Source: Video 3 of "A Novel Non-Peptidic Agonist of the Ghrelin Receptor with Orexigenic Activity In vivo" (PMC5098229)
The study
The authors made small synthetic 2-pyrones and 2-pyridones and tested whether they act on the ghrelin receptor, GHS-R1a, in cultured cells and in mice. One, pyridone 8, was chosen for closer study.

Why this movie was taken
It appears to belong to the live confocal calcium imaging of cells given pyridone 8 or the reference GHS-R1a agonist MK-0677. The caption names neither cell nor compound. The green-outlined cells fit human embryonic kidney (HEK293a) cells stably expressing GHS-R1a tagged with EGFP, rather than the untagged mouse hypothalamic line also used. Which compound was added, and when, is unsure. EGFP reports receptor position; the calcium dye Fluo-4 (brighter when calcium rises), loaded in the calcium experiments, was read with the same green settings, so the two signals cannot be separated by colour. Single field, 360 frames, no clock. The methods give about 1 min of baseline and 2 min after addition, but the frame count does not clearly match this. Scale bar 20 µm.

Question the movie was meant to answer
Does the green fluorescence in these cells change over the recording, in brightness or in distribution, and if so when and in which cells?

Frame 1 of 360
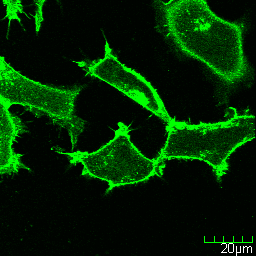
These cells, probably HEK293a, carry GHS-R1a-EGFP, the ghrelin receptor, mostly at the plasma membrane: the receptor traces continuous cell edges, contact sites between neighbours and the thin filopodia or retraction fibres at the corners. Two cells also hold a compact internal cluster, in the elongated cell and the large cell above it, probably receptor in the Golgi or recycling endosomes. From other work, GHS-R1a signals substantially without ligand and internalises constitutively, so an internal pool need not mean agonist is present. The grainy signal across the cell at the left edge may be its upper or lower membrane caught in the optical section.

In the known pathway, an agonist makes the receptor activate Gq, phospholipase C makes IP3, and the endoplasmic reticulum releases calcium within seconds. Arrestin and clathrin then usually draw receptor into endosomes over minutes. If Fluo-4 is loaded, a calcium rise should brighten the whole cell interior, whereas internalisation should thin the rim and add puncta.

For now the interiors are dim against the rims, which fits low resting calcium, though weak dye loading would look the same. The cells are spread and attached. One frame cannot show whether compound has been added, so this serves as the reference state.

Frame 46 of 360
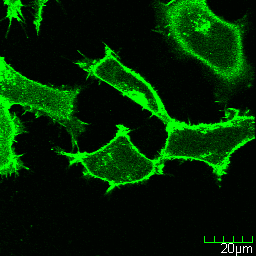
One cell is probably already running a calcium transient by itself. The interior of the cell below the left one brightens diffusely from about frame 15, peaks near frame 25 at about one and a half times its starting level, and gives back just over half of that rise by about frame 41. No other interior brightens at that moment, so gain or focus does not explain it, and Fluo-4 is the likelier source. A single cell acting alone fits spontaneous release, or the receptor's own ligand-free Gq activity, at least as well as an added compound. Only a strip of this cell is in view.

Elsewhere, GHS-R1a-EGFP still marks continuous rims, and the internal clusters in the elongated and large cells persist. Several interiors creep up together after about frame 30, but the thin foot and edge fringes brighten with them, so a slight focus shift could explain that, along with the large cell's broader, softer rim.

Protrusions move too. Two thin strands come to bridge the left cell's foot and the fan-shaped cell by about frame 23, and a side spike appears near frame 39. The elongated cell's long tip fibre shortens as other fine processes appear beside it. Actin turnover probably drives this, as in unstimulated cultured cells.

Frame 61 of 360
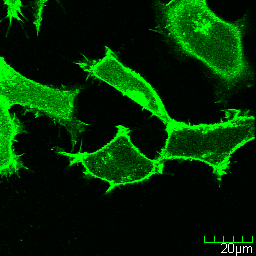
A calcium wave probably sweeps through the elongated cell while other cells begin to rise around it. The elongated cell brightens first at its narrow end, beside the neck and the internal receptor cluster, from about frame 55. The front then crosses the remaining 23 µm or so to the free end in about two frames, and the whole interior is near its peak by frame 61. In other cells such waves arise when IP3 receptors release calcium and sensitise their neighbours along the endoplasmic reticulum. The right-hand neighbour joined to that neck stays dim, so it shows no sign of having passed the signal on.

The left and large cells also brighten, clearly by frames 59 to 61, and the cell below the left one begins a second, smaller rise. Four cells starting within a few frames suggests a shared trigger, such as agonist-driven Gq signalling, but the addition time is unknown and one of them had already fired alone. GHS-R1a-EGFP keeps intact rims and the same clusters, so internalisation does not explain the change. The fan-shaped cell stays dim too, which argues against a field-wide gain change; it may carry less dye or not respond.

The strands bridging the left cell's foot and the fan-shaped cell separate by about frame 56. One now rises from the fan-shaped cell, so the strands probably did not both belong to the foot.

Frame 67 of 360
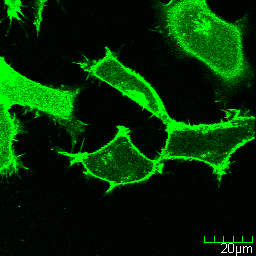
Calcium is probably still climbing in the left and large cells while the elongated cell is already clearing it. The left cell's body brightens most steeply up to about frame 65, until a diffuse signal swamps its grainy receptor pattern, and it is close to its peak at frame 67. Its thin foot barely changes, as expected of a cytosolic dye in a flat lamella holding little cytoplasm. The large cell's interior gains about the same fraction over these frames, roughly a third, from a dimmer start. The elongated cell has by now lost about 40% of its rise, and the cell below the left one dims slightly.

The cells therefore started within a few frames of each other but peak at different times. These opposite trends argue further against a gain or focus change. GHS-R1a-EGFP keeps its rims and internal clusters, so Fluo-4 is the likelier source. Differences in receptor number, IP3 production or store filling could stagger the peaks of an agonist response, but spontaneous release could look similar. The fan-shaped cell and the elongated cell's right-hand neighbour still show no clear rise.

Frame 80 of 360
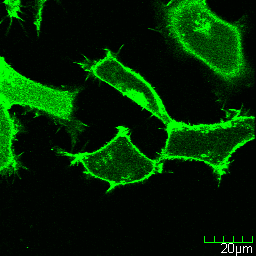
The responding cells are probably clearing calcium from their cytosol, so the rise looks like a transient. The elongated cell leads: it falls almost all the way back by frame 80. The large cell holds its peak until about frame 72 and then loses about half of its rise, until its rim and internal cluster stand out again. The left cell peaks near frame 70 and has come down only about a quarter of the way, with its grainy receptor pattern starting to re-emerge. The cell below the left one dims more gently.

In other cells, SERCA pumps return calcium to the endoplasmic reticulum and plasma-membrane pumps export it, which would suit this decline. Photobleaching is a weaker explanation because cells that never rose keep their GHS-R1a-EGFP rims about as bright. In the large cell the cluster itself dims with the interior, as a dye signal lying over it would make it do. The reversal suits Fluo-4 better than receptor internalisation, and no new puncta are evident. It cannot distinguish agonist-driven from spontaneous release.

The fan-shaped cell and the elongated cell's right-hand neighbour still show no clear response. The elongated cell extends a fine process from its upper corner by about frame 76, so edge remodelling continues.

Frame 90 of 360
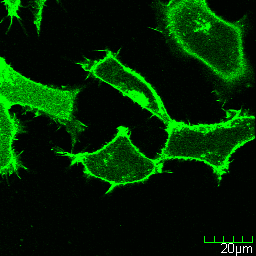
The slowest cells are probably still clearing calcium, while the transient is over in the others. The large cell loses another third of its interior signal and is back at its starting level, with rim and internal cluster in strong contrast, and the elongated cell has levelled off. The left cell keeps dimming gradually but remains the brightest interior; it takes about twice as long as the elongated or large cell to lose half of its rise. The cell below it also stays well lit. Slow decline could mean slower pumping, a larger initial release or continued calcium entry; Fluo-4 brightness alone cannot separate these.

None of the interiors starts a new rise here. The cell below the left one has already risen twice, early on and again more weakly beside the others, so repeated release is possible in these cells, although that second bump is small enough for focus to have added to it. GHS-R1a-EGFP still outlines every cell without obvious new puncta, so the fading is not matched by visible internalisation, though uptake could take longer than this.

The elongated cell's upper-corner process shortens as another extends sideways beside it, consistent with ongoing actin turnover at its edge.

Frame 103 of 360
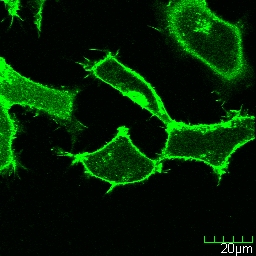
The left cell is probably still bringing its calcium down, slowly and without a second rise. Its interior dims steadily and the grainy GHS-R1a-EGFP pattern stands out further along its upper margin, though it remains the brightest cell body. The cell below it and the large cell also darken slightly, while the elongated cell, its right-hand neighbour and the fan-shaped cell are nearly steady. This long tail suits gradual pumping by SERCA and plasma-membrane pumps, perhaps against some continuing calcium entry, but cannot show what started the transient.

The left cell's thin foot and the fine fringes of the cell below it also fade by frame 103. Because these flat, basal structures weaken together, a slight upward focus drift is as likely as retraction, and could contribute to the interior dimming.

GHS-R1a-EGFP keeps its rims and internal clusters. The fan-shaped cell's scattered puncta were already present, so they do not indicate new internalisation.

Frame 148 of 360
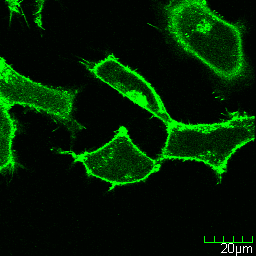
The left cell has probably finished clearing its calcium. Its interior is back at its starting level by about frames 120 to 130 and then stays level, so its mottled receptor pattern and edges stand out. The cell below the left one also darkens to its lowest level so far, with its clearest step around frames 118 to 123.

GHS-R1a-EGFP rearranges visibly only in the large cell, where small spots lie beside its cluster by frames 141 to 148. The fan-shaped cell's puncta shift about, but their number and contrast do not increase, and the elongated cell's right-hand neighbour keeps the few it had along its lower edge. Spots in one cell could be endosomes from delayed agonist-driven uptake, or from the constitutive uptake this receptor shows without ligand, which does not need arrestin (PMC3665924); fading Fluo-4 or a small focus shift could also reveal vesicles already there. The rims remain continuous, so net internalisation is not evident.

The elongated cell loses its sideways process by about frame 133, and the fan-shaped cell's lower spike shortens, consistent with continuing actin turnover.

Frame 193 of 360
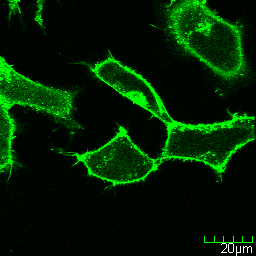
The cells are probably at resting calcium, and the clearest change is now in where the large cell holds its internal receptor. Its compact GHS-R1a-EGFP cluster loosens, and by frames 185 to 193 an irregular arm reaches from it toward the cell's left margin, where separate puncta lay before. Endosomes moving along microtubules and merging with a recycling or Golgi-side pool would look like this, whether uptake is agonist-driven or constitutive. The same cell's rim also becomes grainier and less hazy, so a small focus shift may contribute.

The fan-shaped cell keeps its scattered puncta without an obvious further increase, and rims stay continuous, so this still does not show strong net internalisation. The left cell's interior holds level, and no interior shows a new calcium rise.

Actin-driven edge turnover continues: the elongated cell extends a long sideways fibre again by about frame 171, and the fan-shaped cell's rounded upper knob becomes spiky as its lower spike shrinks.

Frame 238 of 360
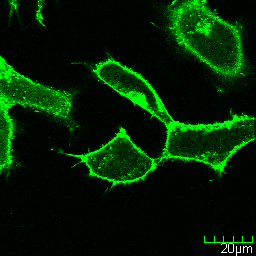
The left cell is probably now showing GHS-R1a-EGFP in endosomes. Discrete puncta stand out across its body from about frame 208 and are clearer by frames 231 to 238. Its interior does not dim over this time, so clearing Fluo-4 cannot be what reveals them. Delayed uptake would fit, and so would constitutive trafficking or a slight focus change that brings vesicles or textured membrane into the section. The fan-shaped cell's puncta do not increase, and the elongated cell's right-hand neighbour shows at most a slight gain along its lower edge, so this is not a general shift of receptor into the cells.

The large cell's receptor arm shortens and its cluster looks compact again, so the loosening I described was reversible endosome movement rather than steady accumulation. Its interior brightens slightly after about frame 215 and stays up, with more grain at its margin; thickening of the cell or a focus shift explains this better than a calcium transient. Rims stay continuous, and no interior shows a clear new calcium rise.

The left cell's foot thins to a sparse remnant with a fine trailing strand, probably retraction, though focus drift could contribute. The fan-shaped cell's paired left strands become one by about frame 215, probably by actin-based zippering or loss of one.

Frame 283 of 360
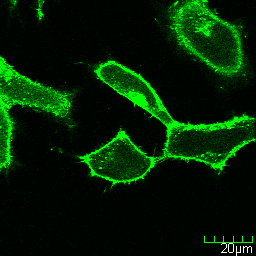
Two cells probably fire again, one after the other. The cell below the left one brightens first, from about frame 250 to a peak near 264, and is mostly dim again by frame 283. The elongated cell follows: slight by frame 261, steep at about 265 to 269, at its peak near 270, and about half cleared by 283. Its rise again begins at the neck end, beside the internal cluster, and crosses to the free end in about two frames, so the same part of the cell probably starts the wave both times. A denser store or more IP3 receptors there could explain that.

Both signals are diffuse, while GHS-R1a-EGFP rims and the elongated cell's internal cluster keep their places, so Fluo-4 is the likelier source. The fan-shaped cell, the right-hand neighbour and the large cell show no comparable rise, which argues against gain or focus. Renewed IP3-driven release from refilled endoplasmic reticulum would fit, as in agonist-driven oscillations known from other cells, but so would spontaneous release in single cells.

The left cell's puncta become less distinct rather than accumulating as its interior creeps up, which weakens my suggestion of delayed uptake there. The fan-shaped cell's long left strand shortens to a stub by frame 283, leaving a faint distal fragment, probably through retraction or breakage.

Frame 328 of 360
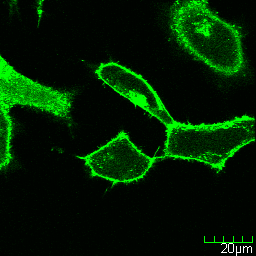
The left cell is probably having its own second calcium rise, after the elongated cell has cleared the one noted earlier. The left cell's interior brightens slightly by about frame 298, clearly by 305, reaches its peak near 320 and is still bright at 328. A smooth, body-wide signal again fills in between its receptor puncta, as Fluo-4 would do and endosome formation would not. This climb takes about 30 frames, against roughly 10 for the first, and reaches only about half as high, so release may be slower or partly sustained by calcium entry.

Three cells have now risen again, one at a time: the cell below the left one, the elongated cell and the left cell. The early rise, by contrast, began in these cells and the large cell within a few frames. Agonist-driven oscillations drifting out of step would fit, and so would unsynchronised spontaneous release. The other cells show no clear rise, which argues against a gain change.

GHS-R1a-EGFP keeps continuous rims, internal clusters and the fan-shaped cell's puncta, so strong net internalisation is still not seen. The fan-shaped cell's paired left spikes become one longer spike by about frame 313, probably through actin turnover.

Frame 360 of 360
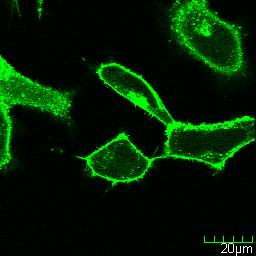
The left cell is probably clearing its second calcium rise as the recording ends. Its interior dims gradually, more clearly from about frame 344, and its receptor puncta stand out again by frames 349 to 360. Puncta that fade and return with the diffuse signal are best explained by Fluo-4 masking existing vesicles, so they are poor evidence of new uptake there. The elongated cell stays low, and no other cell shows a clear rise.

The large cell gains more GHS-R1a-EGFP grains between its cluster and left margin by frames 355 to 360. Endosome movement would fit, but so would a slight focus shift bringing sloping membrane into the section.

Over the whole movie, calcium probably rose and fell more than once in the left and elongated cells and in the cell below the left one, and once in the large cell, while receptor stayed mainly at the surface with modest internal rearrangement. The near-simultaneous rise around frames 55 to 65 suits a shared trigger such as agonist-driven Gq signalling. The earlier lone rise and the staggered late ones suit spontaneous or ligand-free activity as well. Without a known addition time or control, neither can be excluded.

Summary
These cells, probably HEK293a, hold GHS-R1a-EGFP mostly at the plasma membrane, with internal pools in some cells. In the known pathway, the active receptor drives Gq, IP3 production and calcium release from the endoplasmic reticulum. It also signals and internalises without ligand (PMC3665924).

The cell below the left one probably fired alone first (about frames 15–41, peak near 25). Around frames 55–65 calcium probably rose in the elongated, left and large cells almost together, with a smaller second bump in the cell below the left one. In the elongated cell the rise swept from its neck end to its free end in about two frames. The elongated and large cells recovered by about frame 90, the left cell by about 120–130. Late rises came one cell at a time: the cell below the left one (peak near 264), the elongated cell (near 270) and the left cell (near 320, still clearing at the end).

Receptor rims stayed continuous, while puncta and the large cell's cluster rearranged modestly. Edges kept turning over, and several cells became more compact. Pumping by SERCA and plasma-membrane pumps would suit the declines, but pump activity was not measured.

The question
Yes, the fluorescence changes, and the movie answers this partly. Brightness changes are clear: diffuse interior signal rises near frame 20 in one cell, near frame 60 in four, and again late in three (compare frames 1, 24, 61, 67, 103, 264, 270 and 320). The fan-shaped cell and the elongated cell's right-hand neighbour show no clear rise, which argues against a gain change. Fluo-4 reporting calcium is the likeliest source, though the shared green channel leaves this an inference.

Distribution changes are weaker. Puncta become more distinct in the large and left cells (frames 148 and 238) but do not increase in the fan-shaped cell. Focus drift and, late in the left cell, Fluo-4 confound them, and strong internalisation is not seen. Neither compound nor addition time can be identified. The shared rise near frame 60 is the best candidate for a response to it.

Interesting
First, cells retract and become more compact: the fan-shaped cell's outline shrinks by about a fifth and the elongated cell's by about an eighth, the left cell's foot disappears, the spiky edge of a cell at the top margin mostly withdraws, and the fan-shaped cell's broad contact with its neighbour narrows to a strand (frames 1, 238 and 360). The shape change is fairly certain, although focus drift may exaggerate the loss of thin edges. Receptor-driven RhoA contractility, phototoxicity or ordinary motility could cause it. Compare vehicle, unilluminated and ROCK-inhibited cells, using z-stacks.

Second, four cells rise almost together near frame 60, yet one fired alone before that and three fire again out of step. The elongated cell's wave starts at the same end both times. I am fairly sure of the timing, and unsure of the cause: agonist oscillation, ligand-free receptor activity or spontaneous release. Use a red calcium dye with timed addition, a GHS-R1a antagonist and an inverse agonist, a Gq inhibitor and calcium-free medium, with faster imaging of the wave.

Third, the fan-shaped cell's retreating strand leaves receptor-bearing fragments behind (frame 360). The fragments are visible, but their nature is a guess: broken retraction fibres or migrasome-like remnants. Label tetraspanin-4 and membrane, and follow them with super-resolution or correlative electron microscopy.

